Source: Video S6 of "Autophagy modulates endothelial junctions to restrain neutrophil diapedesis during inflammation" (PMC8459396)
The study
The authors examine what the autophagy machinery of endothelial cells, which line blood vessels, does during acute inflammation, using mouse models and cultured human umbilical vein endothelial cells (HUVECs).

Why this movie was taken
It belongs to the cell-culture work on the handling of the adhesion molecule PECAM-1. HUVECs were transfected with GFP-LC3 (green; LC3 is an autophagy-related protein that appears as puncta when attached to membranes) and stimulated with LPS (1 µg/ml; 4 h according to the methods). PECAM-1 (magenta) was labelled in the living cells with a non-blocking AF-555 anti-PECAM-1 antibody (2 µg/ml), added 5 min before imaging. Single-panel confocal time-lapse; the methods give 30 s intervals. A title card comes first. A clock is printed at lower right (0:29:31 in the last frame) and a scale bar at lower left (2 µm in the last frame; whether the zoom changes earlier is not known).

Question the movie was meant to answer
How do the antibody-labelled PECAM-1 and GFP-LC3 signals behave over time, and how do their positions relate to each other?

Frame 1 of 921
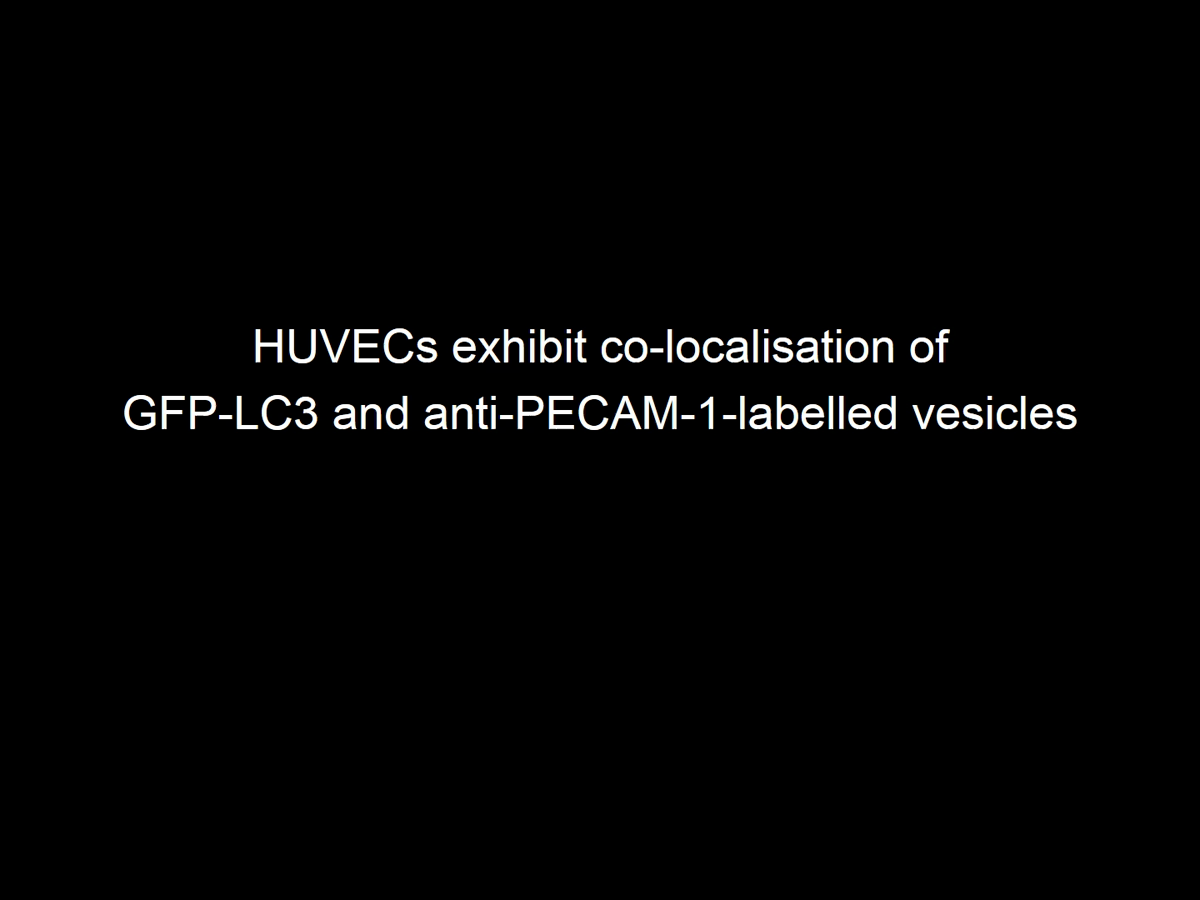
Endothelial cells line blood vessels and hold together at junctions where PECAM-1, a transmembrane adhesion molecule, binds PECAM-1 on the neighbouring cell and helps leukocytes cross. Work on other endothelial preparations shows that PECAM-1 is not fixed there: it cycles between the junction and a membrane compartment just beneath it. LPS acts through TLR4 to switch these HUVECs into an inflamed state, and the study asks what their autophagy machinery then does. Cytosolic LC3 is diffuse; once conjugated to lipid it decorates autophagosomes, or single-membrane endosomes in non-canonical pathways, and GFP-LC3 becomes punctate. Because the anti-PECAM-1 antibody is added to living cells only 5 min before imaging, it should first mark surface-exposed PECAM-1, so labelled vesicles inside a cell would most simply be molecules recently internalised from the surface. Shared, co-moving puncta would suggest that LC3-bearing membranes handle this cargo, though overlap alone could not separate autophagosomes from LC3-coated endosomes, or show whether the cargo is degraded or recycled.

No cell is visible yet. The title card states that the two labels co-localise, which is the authors' claim, still to be tested; the cells' inflamed state is known only from the protocol.

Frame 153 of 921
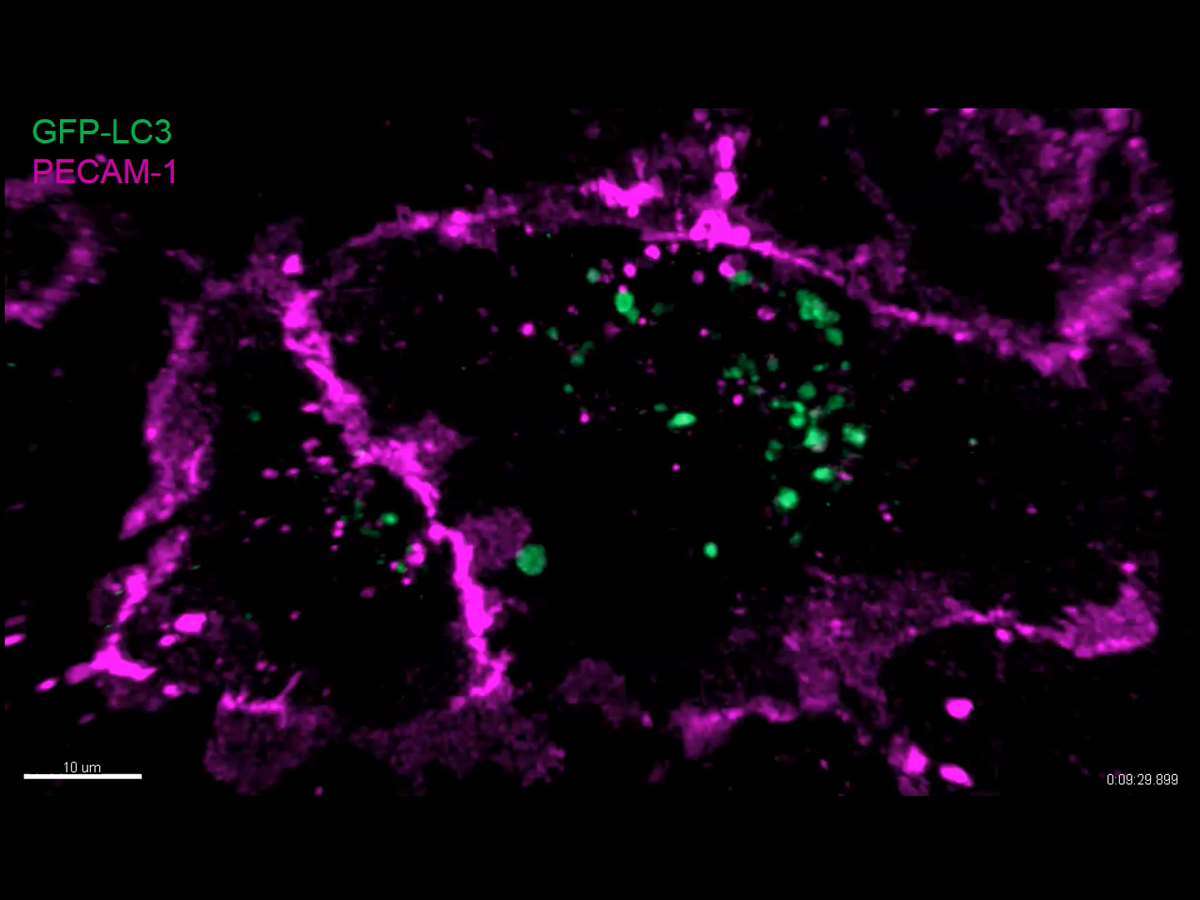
The endothelial cells hold most of their labelled PECAM-1 at their shared borders, as expected for a protein binding its partner on the next cell. Broad, mottled patches flanking the bright lines are probably places where neighbouring cells overlap. PECAM-1 also sits in many separate puncta inside these borders, several lying close to the junction between the large cell and its smaller neighbour. If the clock starts with imaging, the antibody has been present for about 15 min, long enough for endocytosis, although one frame cannot exclude surface clusters or show the route taken.

The large cell carries many GFP-LC3 puncta, mostly gathered in one interior region, while the smaller cell has only a few. This fits LC3 on membranes, though expression may differ between transfected cells and the brightest bodies could be overexpression aggregates. Most LC3 and PECAM-1 puncta are still separate; a few touch or partly overlap, so co-localisation is limited here, and shared movement remains untested.

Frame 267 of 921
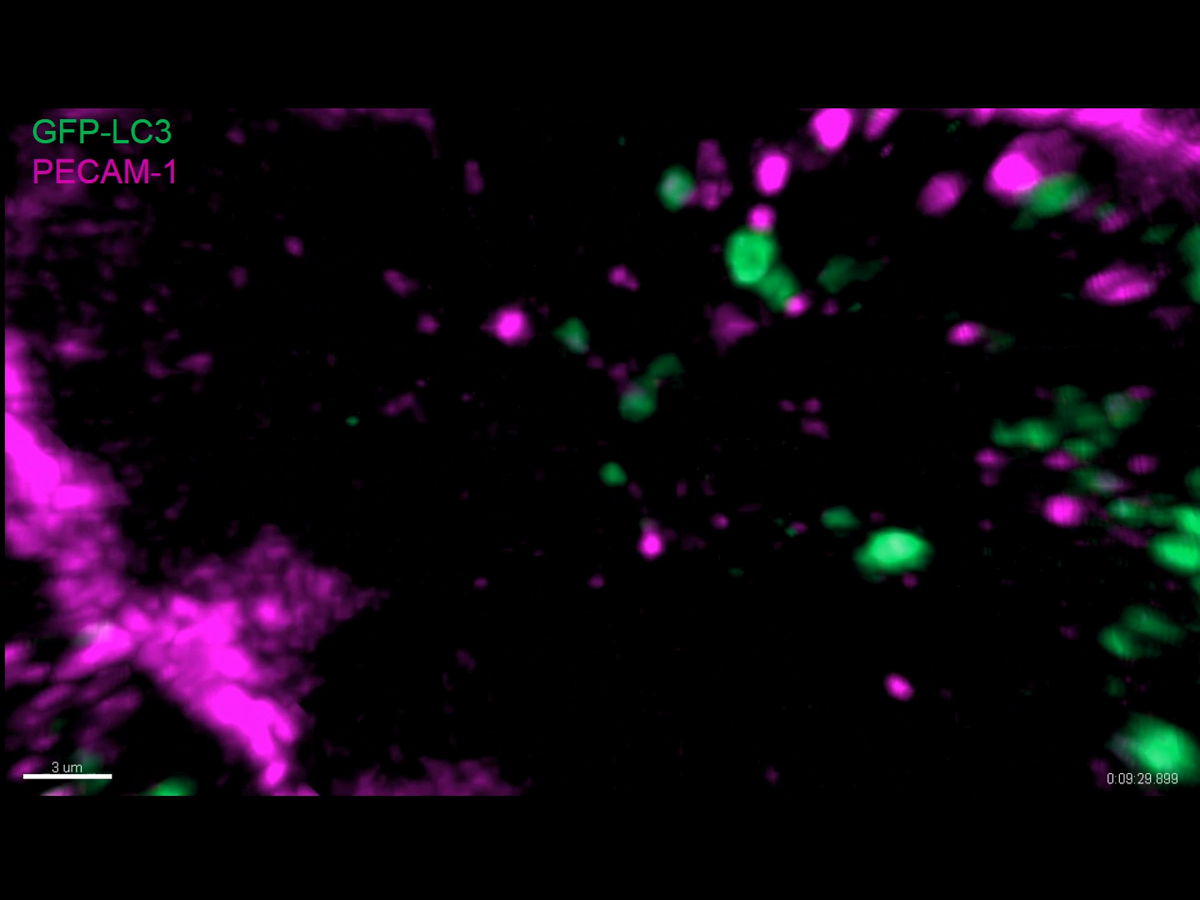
The cells have not moved on: the clock stays at 9 min 29 s while the view closes in on the large cell's interior, so nothing here shows trafficking. What the magnification adds is a finer picture of how the two compartments relate at one instant.

The larger LC3 bodies measure roughly 1.5-2.5 µm, big for single autophagosomes, so they may be LC3-coated endosomes, clusters of vesicles or overexpression aggregates. One near the upper junction has a slightly brighter rim, hinting at LC3 on a limiting membrane, and small PECAM-1 puncta abut it. Several dimmer LC3 bodies contain faint PECAM-1 signal, as does a spot at the junction with the smaller cell, while many PECAM-1 puncta carry no LC3. The population is therefore mixed, consistent with LC3 membranes meeting only part of the PECAM-1 pool. The stretched puncta near the junction probably reflect perspective in a rendered volume, not tubules, and apparent contacts could lie at different depths. Joint movement would be the better test.

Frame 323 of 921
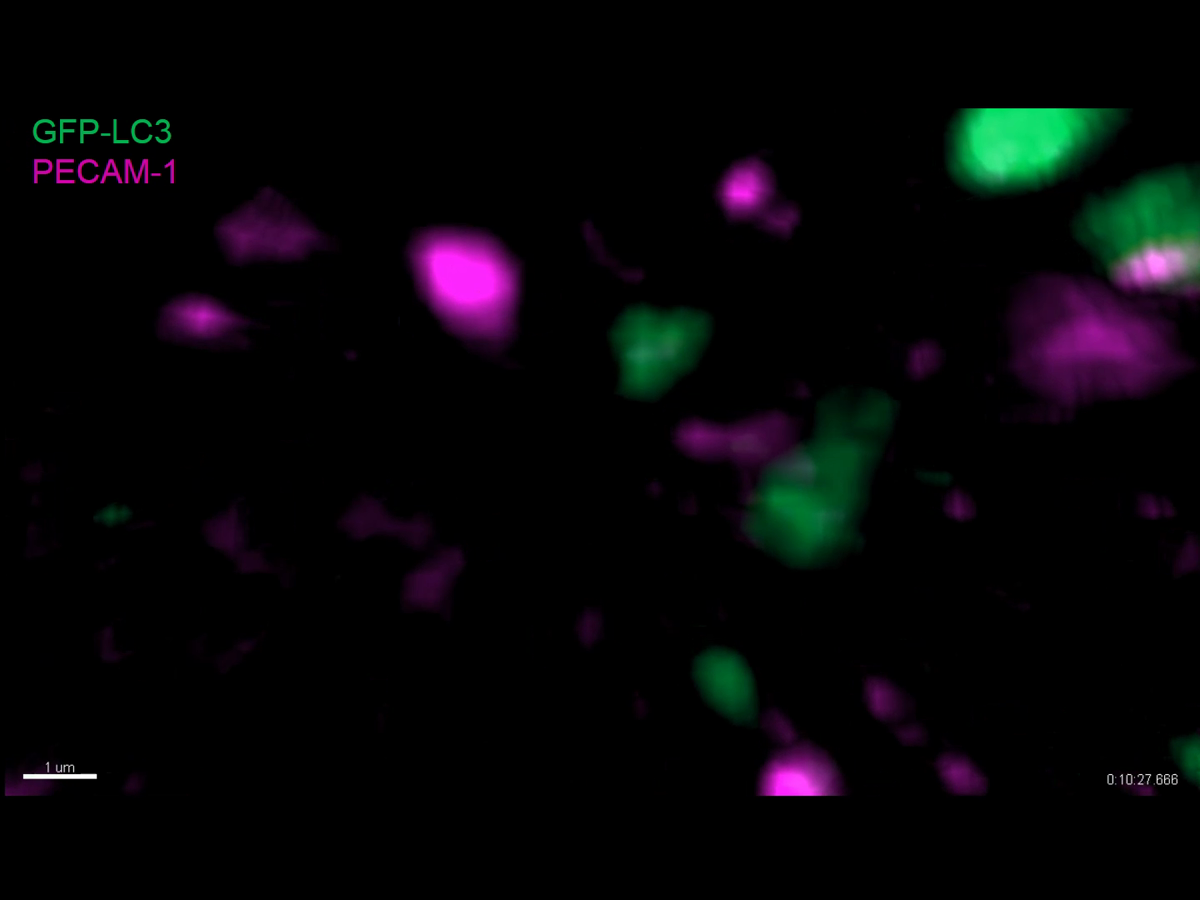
Time runs again, by about a minute, and LC3-bearing membranes and PECAM-1 carriers mostly jostle near one another rather than travelling far. Visible change comes in essentially one 30 s step: the two-lobed LC3 body elongates, while the adjoining PECAM-1 puncta regroup into a short string still touching it. The brightest PECAM-1 body changes from round to teardrop-shaped and separates slightly from a nearby LC3 body, so that proximity was not attachment.

The firmest association is at the large LC3 cluster, where PECAM-1 stays overlapped on the edge of one lobe before and after the step. This persistence favours tethering or partial sharing of membrane over chance passing, but does not show engulfment. The neighbouring large LC3 body has a clearer rim before the step, strengthening the case for a vesicle over a solid aggregate. Net shifts of about a micrometre or less suggest confined movement, though 30 s sampling could hide brief motor-driven runs, and the faint PECAM-1 puncta cannot be matched across it.

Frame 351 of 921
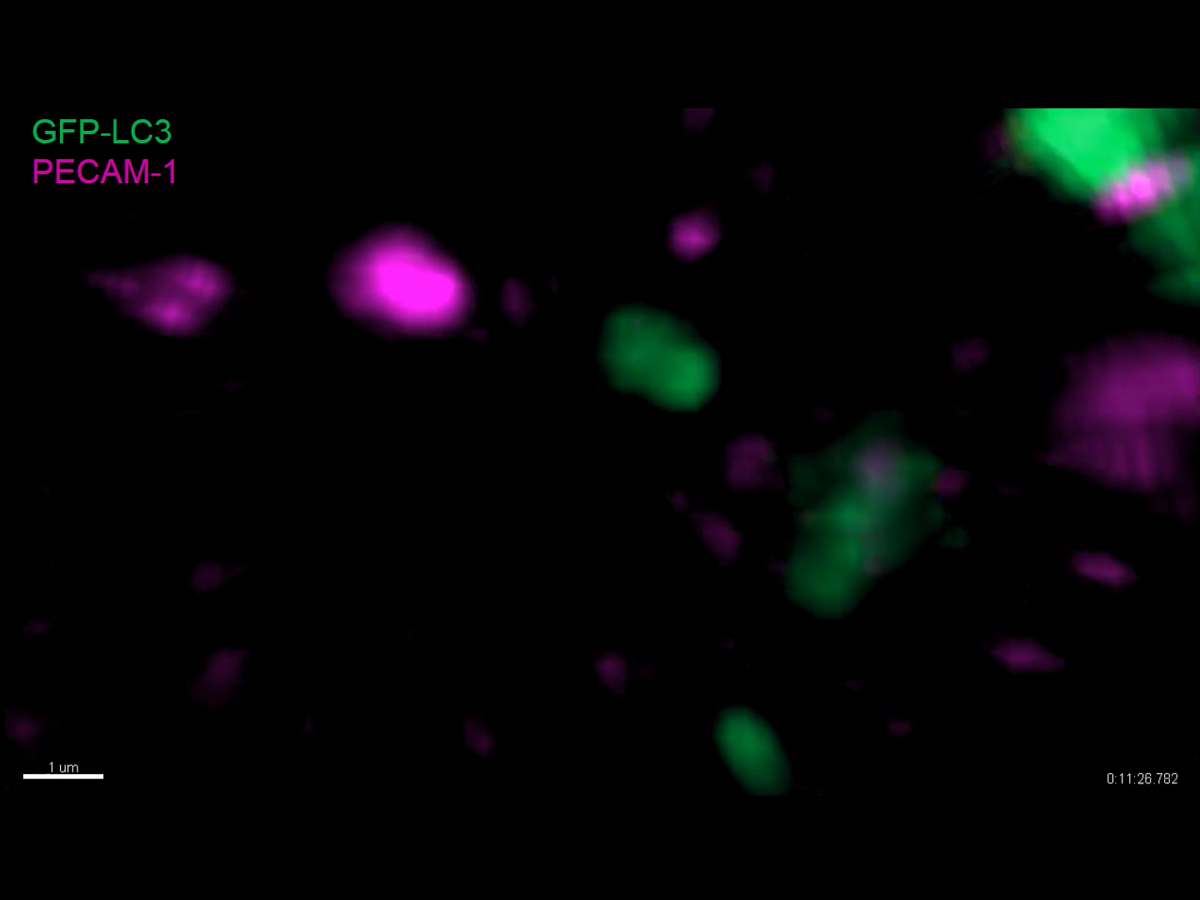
LC3-bearing membranes keep changing shape and partners over about a minute, again in two roughly 30 s steps, and PECAM-1 contacts differ in how long they last. At the central LC3 body, the PECAM-1 string first compacts while faint PECAM-1 spots appear over the LC3 signal. It then becomes two smaller puncta set apart from the body, while one PECAM-1 spot remains within the LC3 outline. Transfer of part of the carrier is possible, but so is a separate vesicle passing above or below.

At the bright LC3 cluster, the PECAM-1 patch persists but now lies between two LC3 bodies rather than on the outer edge of one. That supports lasting association with the cluster, but not a fixed attachment site. The smaller LC3 body rounds up, then becomes two-lobed, suggesting deformable or clustered vesicles rather than a rigid aggregate. The brightest PECAM-1 body remains LC3-free. Nearby, two dimmer PECAM-1 bodies give way to one with several bright spots, perhaps by clustering, though one may have left the imaged volume.

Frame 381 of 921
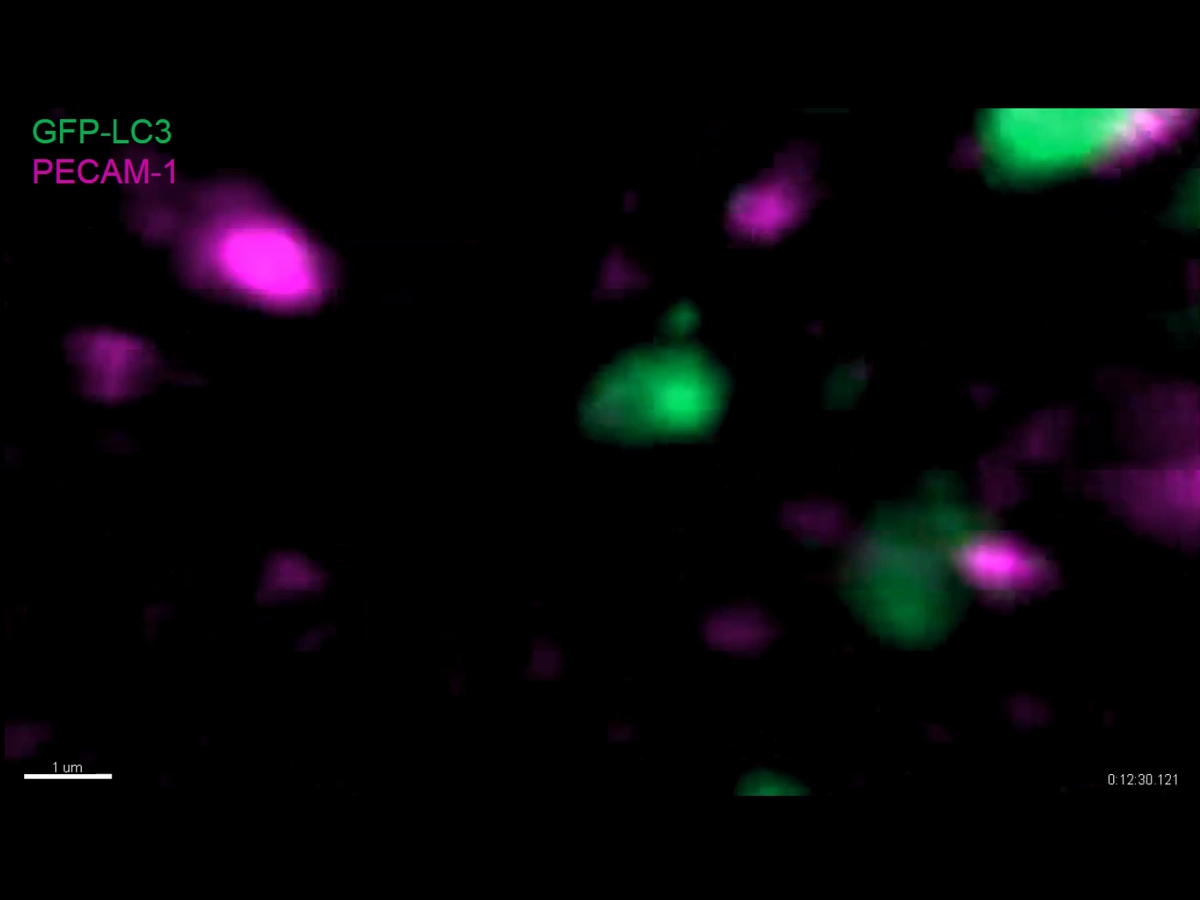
LC3-bearing membranes go on remodelling over about a minute, in three abrupt steps. The smaller LC3 body brightens most: its peak LC3 signal rises about 1.7-fold and its total by roughly two-thirds. The central LC3 body does not brighten, so LC3 conjugation onto this one body, or merging of small LC3 vesicles with it, fits better than a change in the whole image. It carries a tiny LC3 bud for one time point, loses it, then has another on a different side, suggesting brief vesicle docking or budding.

In the last step a bright PECAM-1 punctum appears against the central LC3 body, overlapping its edge, where only faint puncta had been. Its approach was not captured, so it could be a carrier delivered from nearby or from another depth, and docking cannot yet be told from fusion. The LC3 body itself goes from lobed to ragged to rounder.

The brightest PECAM-1 body moves about 1.5 µm farther from the smaller LC3 body in the last step, possibly motor-driven, and shows a first faint trace of LC3 over its core. PECAM-1 persists at the bright LC3 cluster. The two dim PECAM-1 bodies I suggested had clustered are separate again, so no lasting merger is supported.

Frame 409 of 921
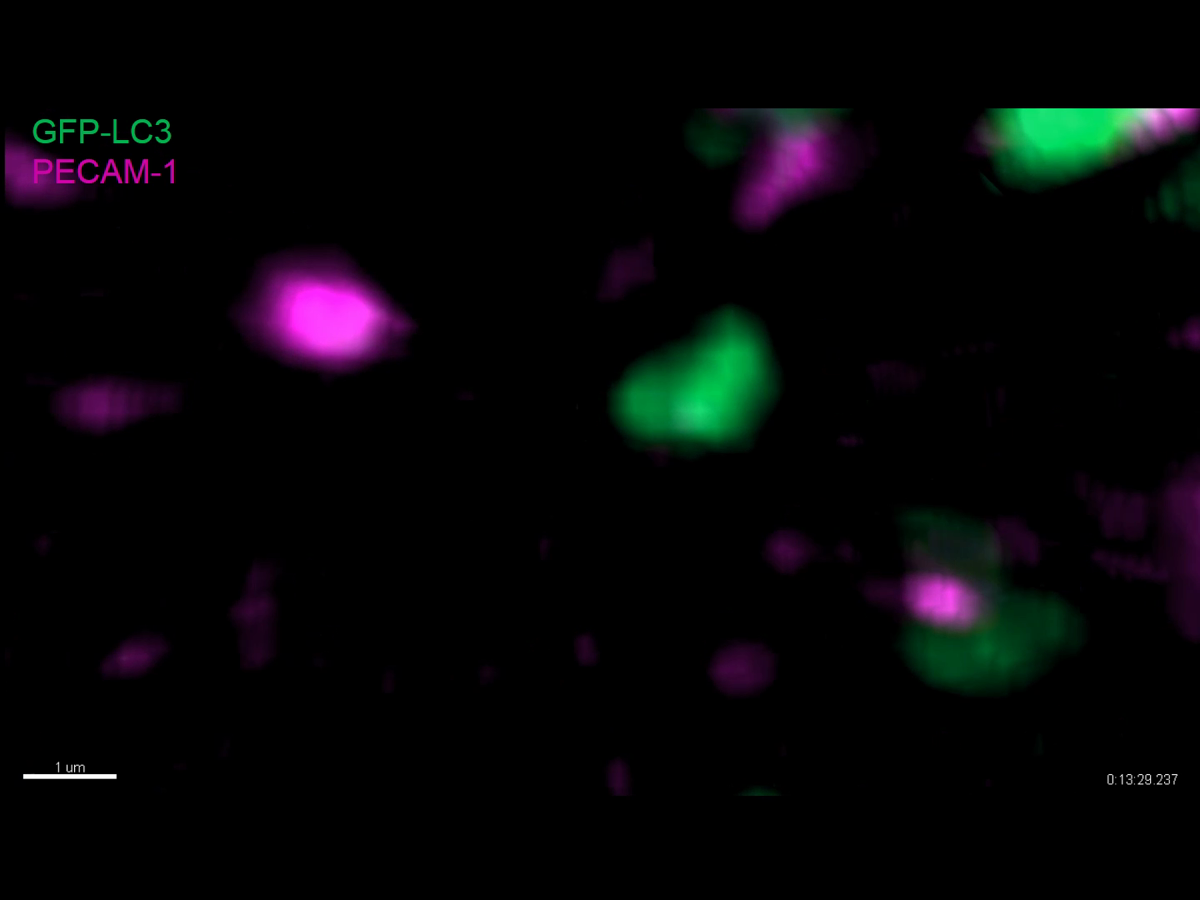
The PECAM-1 carrier that recently met the central LC3 body stays with it through a 30 s sampling step, the only clear step in this minute. The pair rearranges: the LC3 signal changes from a rounded body to a dim lobe and a larger lobe, and the PECAM-1 punctum goes from the outer edge to the notch between them, overlapping both. This favours tethering or the start of enclosure over chance passing, but a vesicle lying above or below would look similar, and fusion is not shown.

The smaller LC3 body loses its separate bud and gains a lobe on that side, so the bud may have merged with it; its total LC3 signal rises by about a quarter, so it is still growing. A second PECAM-1 body elongates and now abuts a dim LC3 patch at the edge of view, while PECAM-1 persists at the bright LC3 cluster.

The brightest PECAM-1 body moves about 0.7 µm back toward the smaller LC3 body. That reversal weakens my suggestion of directed motor transport, though bidirectional motors remain possible. The trace of LC3 over it is still faint but present, strongest on the flank toward the LC3 body, so this carrier may be starting to recruit LC3.

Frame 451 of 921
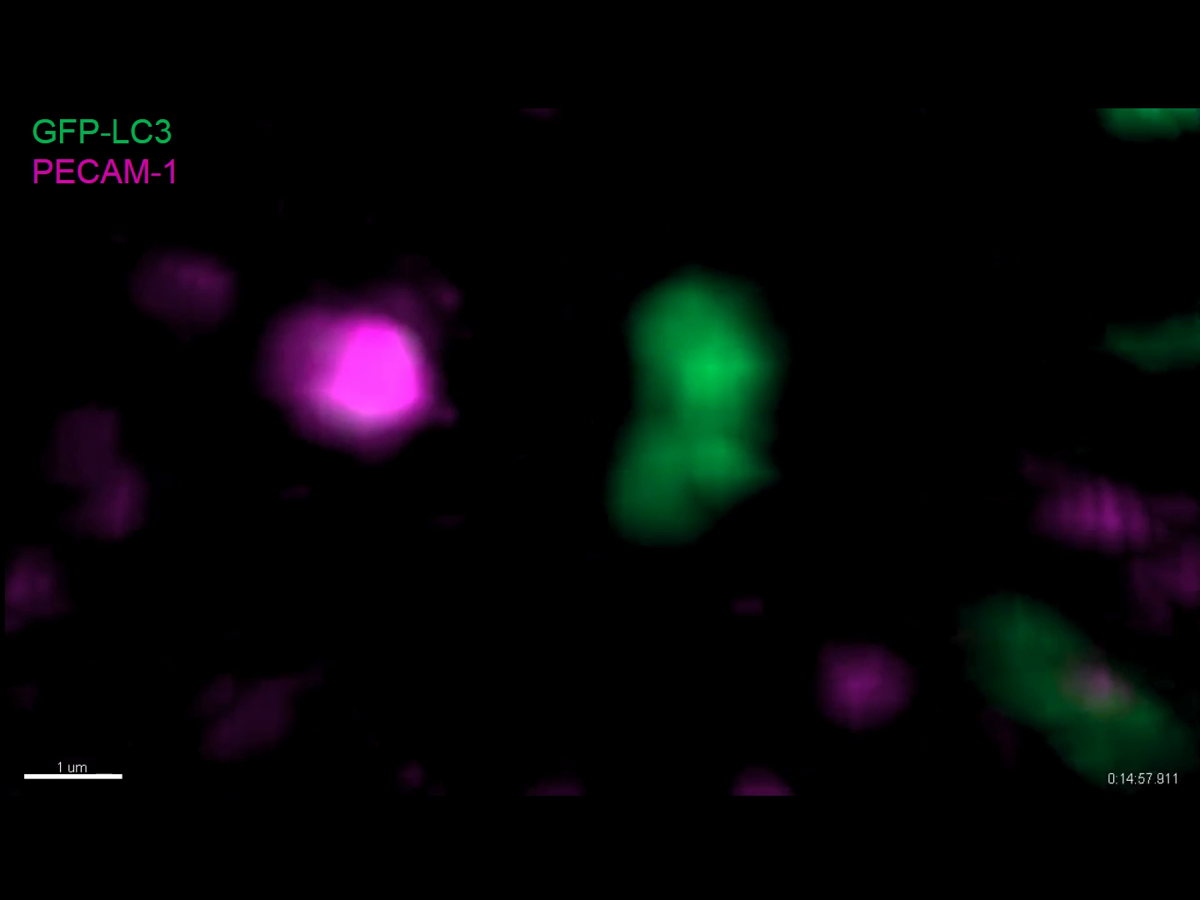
The smaller LC3 body grows into a large one, and the brightest PECAM-1 body begins to gain LC3 of its own. Over three abrupt steps the LC3 body rounds, then stretches to about 2.6 µm with several lobes; its area and total LC3 signal rise by about half or more, mostly in the first step. Merging of LC3-bearing vesicles, or continued conjugation onto an expanding membrane, would fit, though entry from another depth could contribute.

The PECAM-1 carrier's faint LC3 nearly vanishes in the first step, then returns several-fold stronger in the second and persists after the third, spread over its core as well as one flank. The LC3 body stays more than 2 µm away, so LC3 may have been conjugated directly onto the carrier or brought by a dim vesicle; overlap in depth is less likely as it travels with the carrier. A PECAM-1 punctum also touches this carrier after the second step, then either separates as the dimmer body now beside it or merges.

The contact followed at the central LC3 body loosens: its bright PECAM-1 punctum dims in the first step, and by the end a faint spot remains within the elongated LC3 outline while other PECAM-1 lies outside. Splitting with partial retention fits, but exchange of carriers cannot be excluded, and dimming does not show degradation.

